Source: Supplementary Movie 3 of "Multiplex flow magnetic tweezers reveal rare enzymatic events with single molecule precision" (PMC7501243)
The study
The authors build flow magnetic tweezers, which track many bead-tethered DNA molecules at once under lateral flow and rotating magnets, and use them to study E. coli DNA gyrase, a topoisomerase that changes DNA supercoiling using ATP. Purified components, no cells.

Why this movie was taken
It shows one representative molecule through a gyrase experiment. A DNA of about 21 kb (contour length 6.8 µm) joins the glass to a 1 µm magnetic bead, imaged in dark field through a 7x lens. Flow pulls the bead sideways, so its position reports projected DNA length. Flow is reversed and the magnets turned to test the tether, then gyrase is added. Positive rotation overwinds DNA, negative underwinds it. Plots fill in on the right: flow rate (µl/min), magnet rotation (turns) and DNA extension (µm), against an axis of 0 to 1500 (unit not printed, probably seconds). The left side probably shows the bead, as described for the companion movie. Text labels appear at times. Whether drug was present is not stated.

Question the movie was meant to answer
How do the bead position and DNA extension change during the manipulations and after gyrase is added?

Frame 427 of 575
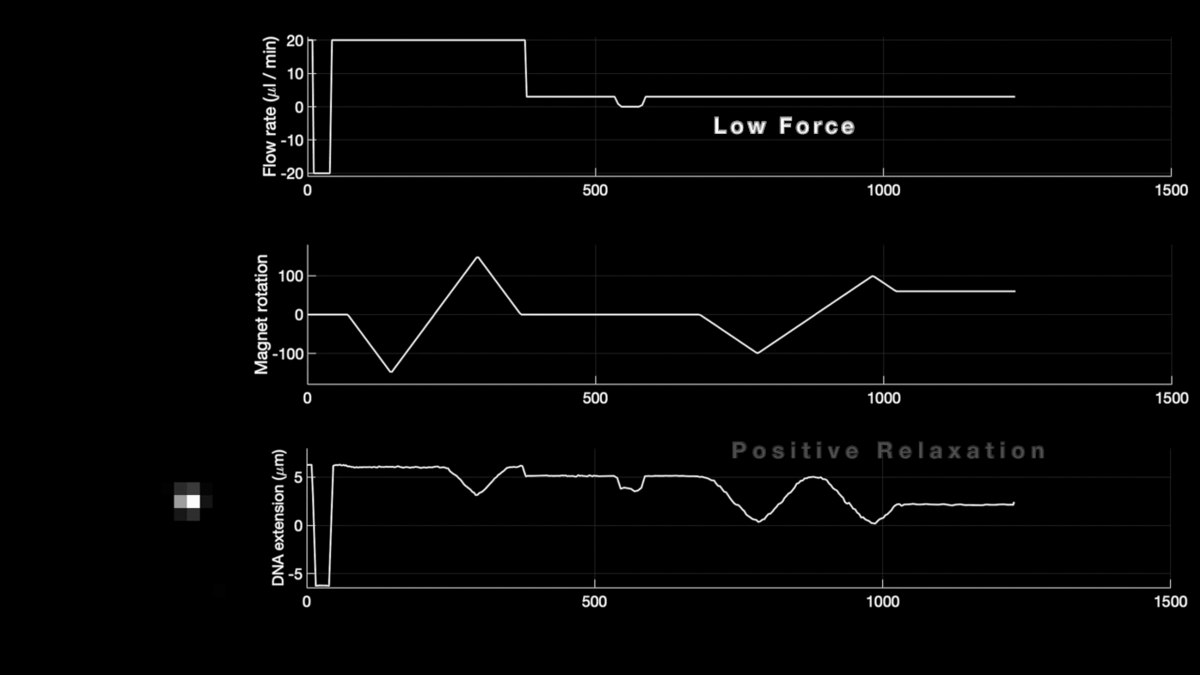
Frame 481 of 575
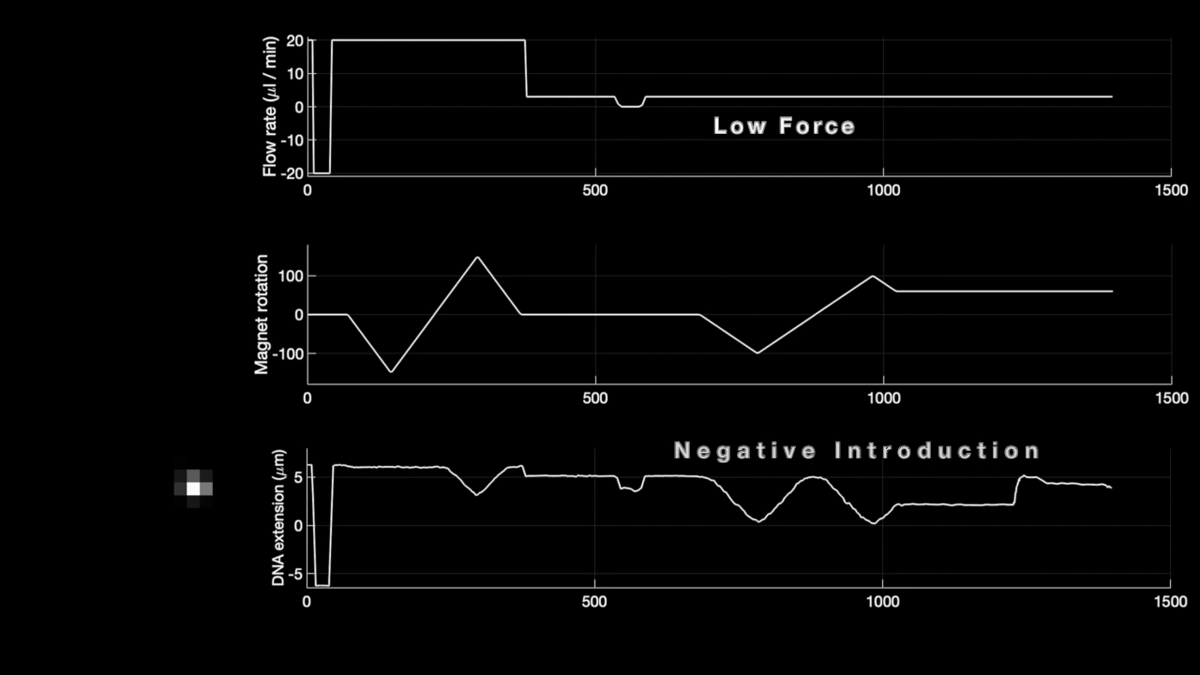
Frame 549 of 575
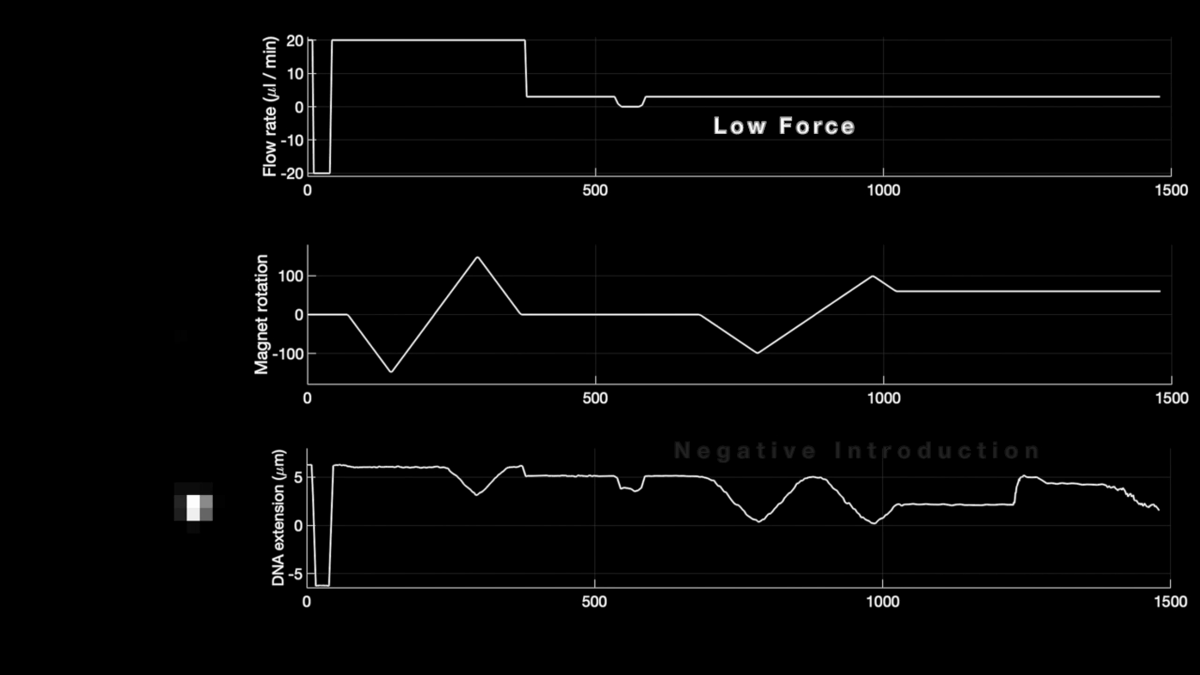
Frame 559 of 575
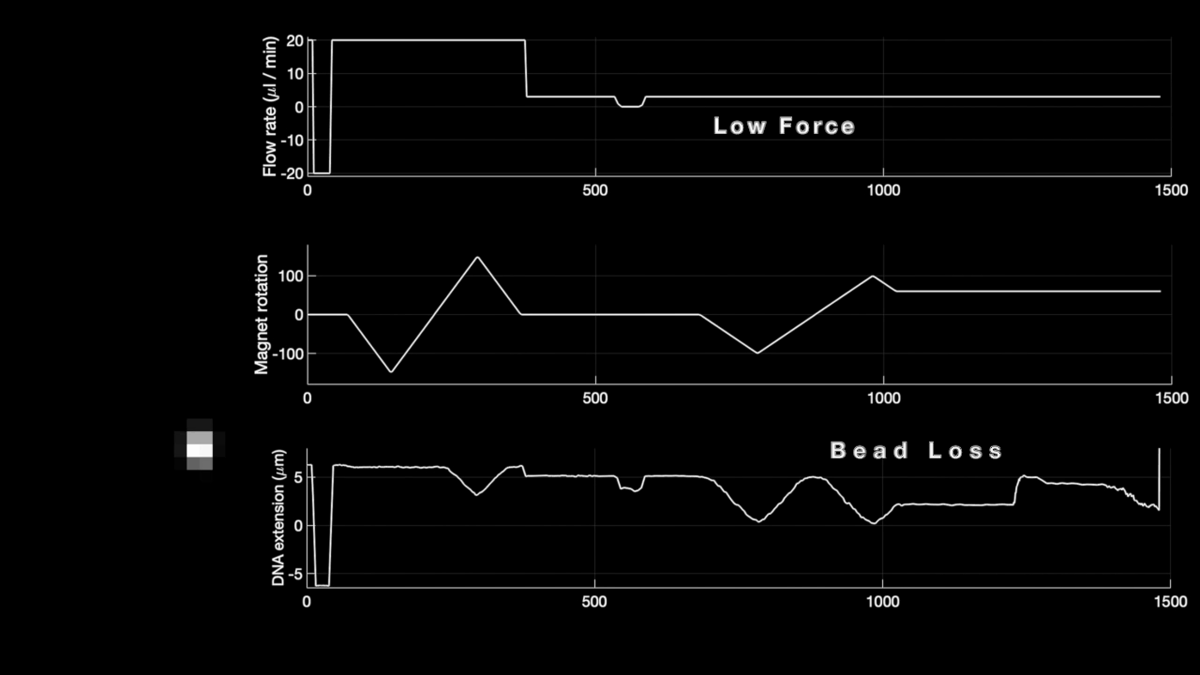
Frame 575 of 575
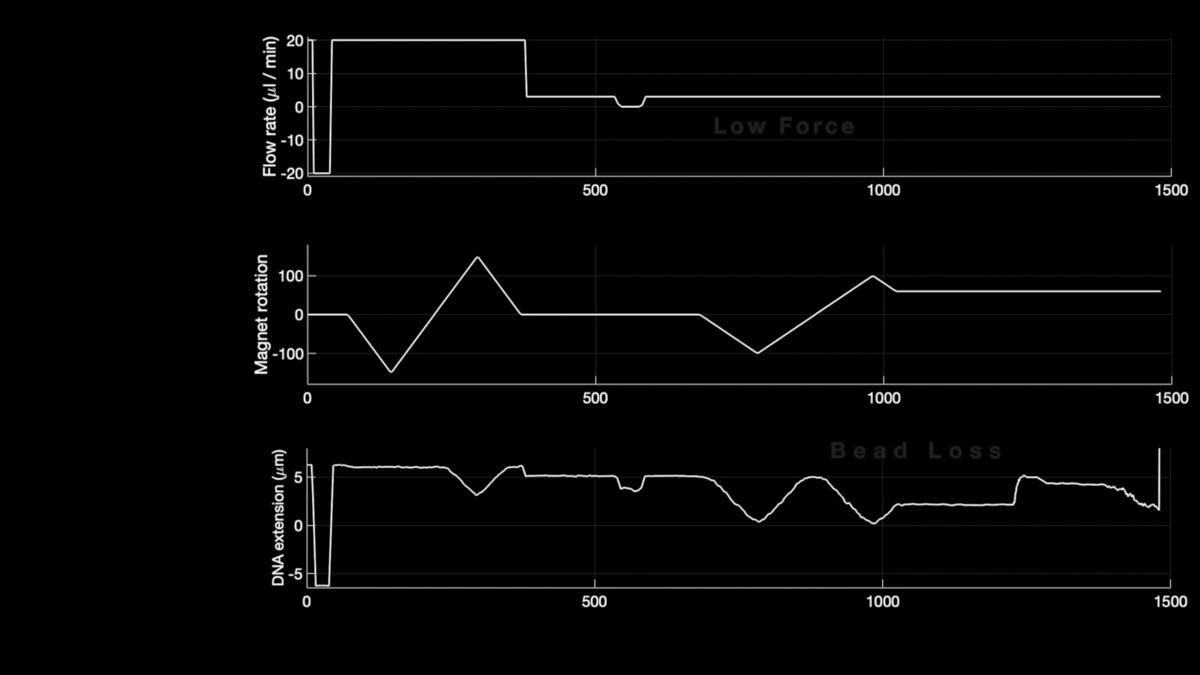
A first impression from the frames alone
Negative supercoiling apparently stalls for about 100 units at 4.2-4.4 µm, then resumes without any outside change. Seen: shortening nearly stops at 4.4 µm, drifts to about 4.2 µm, then resumes and reaches 1.6 µm. Inference: on this tether's own low-flow curve the stall lies at only about -30 turns, far short of where activity later carries it. A fixed torque or supercoiling limit therefore cannot explain it. A long-lived off-pathway gyrase state, or loss of one enzyme and arrival of another, fits better. The slow drift equals only about 2 cycles, so it could be rare cycles or gradual wrapping by extra gyrase.

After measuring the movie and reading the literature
Gyrase rests 100 s between two supercoiling bursts
On the one DNA molecule filmed, the enzyme gyrase put in about 30 turns of negative supercoiling, did almost nothing for about 100 seconds, then worked again in short bursts until the bead was lost; the paper already plots what appears to be this same rest, and why it happens is untested.

The tests that would name the cause (pause statistics against enzyme and ATP, washout during a stop, the force on this tether) cannot be run on this movie, so only the stop itself is established, in one tether.

Gyrase removes positive supercoils and then adds negative ones, two turns per cycle. Here the tether is relaxed from +60 turns, shortens from 5.0 to 4.38 µm, and then stays within 0.2 µm for 99 s before shortening to about 2 µm and being lost. On its own rotation curve the stop is at -28 to -33 turns; activity later reaches about -70. Rates are 0.61, then 0.015, then 0.35-0.78 cycles/s. Plotted flow and magnets are flat and the bead keeps jittering. The drift is small, about one cycle, mostly at 1335-1347 s; it exceeds three of three null windows. The first burst is drawn from few frames, so its shape is unresolved.

The first reader was right that a fixed torque limit fails for this tether, but a special off-pathway state is not shown. At 0.2 nM enzyme, with burst starts spread over hundreds of seconds, one enzyme leaving and another arriving would give such gaps; so would a bound pause. Against simple waiting, several tethers linger near 4.4-4.6 µm before the main compaction, so slowing near the start of buckling stays open. Stops at other lengths, here and at 1250 nM drug, speak against a single stopping point.

Does it repeat? Movie 2, the only other gyrase movie, has no stop above 5-7 s by the same measure. Among 11 tethers readable in the movies and figures, about 4 show a stop of roughly 60 s or more between two shortenings; these were read mostly by eye, chosen by the authors, and two contain drug.

The paper already plots it, apparently from the same tether: Suppl. Fig. 5 upper right matches Movie 3 with 0.6 cycle error, against 6.6 for Movie 2 or 1.7 at its best shift. That panel begins after the first burst, so the stop looks like a baseline. The text mentions bursts and a pause before negative introduction; I found no stop durations, and the analysis keeps only the steepest 25 s. The Mars paper, the nearest other one I opened, reports rates and delays.

Conclusion: a real gap between bursts, already plotted, cause untested, low novelty.

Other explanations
1. Long-lived off-pathway state of one bound gyrase: a form of the bound pause above (about 30%). Fits equally well; nothing singles it out and no off-pathway state is seen.

2. Supercoiling-dependent slowing near the start of buckling: about 20%. A fixed limit is excluded for this tether, since it later reaches about -70 turns. A probabilistic slow step is not: several published tethers linger near 4.4-4.6 µm. Negative introduction is lost near 0.5 pN (Fig. 4c) and this tether's force is not given. Against: stops also occur at 2.2-3.9 µm here and about 2.3 µm at 1250 nM drug.

3. Wrapping by extra gyrase as the cause of the small drop: cannot tell. A no-ATP tether drifts down slowly (Suppl. Fig. 3b, by eye), but its DNA was positively coiled. One catalytic cycle gives the same size. This explains only the drift, not the stop.

4. Ciprofloxacin-bound complex: about 8%. Drug status of this tether is not stated; breaks were pooled from ten experiments across drug concentrations, and two of the four long stops are in drug. Burst rates of 0.35-0.78 cycles/s argue against high drug only.

5. Bead sticking: under 5%. Jitter persists, and release should give one jump, not staged shortening.

6. Unplotted change of buffer or magnet height: about 3%. Magnet height constant in all experiments; buffer timing not shown.

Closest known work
PMC7501243 (source, opened) is the nearest: it appears to plot this same stop and plots similar ones in other tethers. Left as new: only that this stop follows a first burst, plus its position on the tether's own turn curve.

PMC9470159 (Mars, 2022; passages opened): same laboratory and assay; burst rates and start delay over 2,406 molecules; no pause analysis in the passages found.

PMC5983639 (gyrase review; passages opened): mechanism and processivity; no burst-pause record found.

PMC7038939 and PMC11626157 (search results only, not opened): wrapping domain and chiral wrap, relevant to rival 3.

Nöllmann et al. 2007 was not opened; only its force-velocity plot reprinted in the review file was seen. A reviewer says previous reports found a burst mode in positive relaxation. Gore et al. 2006 is cited only. Whether they report stops of this length is untested.

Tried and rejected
Early bead and axis reads used a wrong crop or included labels; checks failed. Flow and magnet tip readings in checks were unreliable and not used. The first Movie 2 digitisation locked onto axis text, redone in a check. Stuck bead and frozen film rejected. The earlier correlation r = 0.998 with Suppl. Fig. 5 was weak by itself, because any two monotonic curves correlate, so I added shift and other-tether controls.

Results against my reading: Movie 2 lacks the stop; several tethers linger near the same extension, so I lowered the burst/wait explanation from 75% to 65% and raised rival 2 from 10% to 20%; the drift exceeds all three non-overlapping null windows, so it is probably real though small. Unresolved: Suppl. Fig. 5 implies 0.091 µm per cycle, this tether's curve about 0.13, and the authors' reply about 0.12.

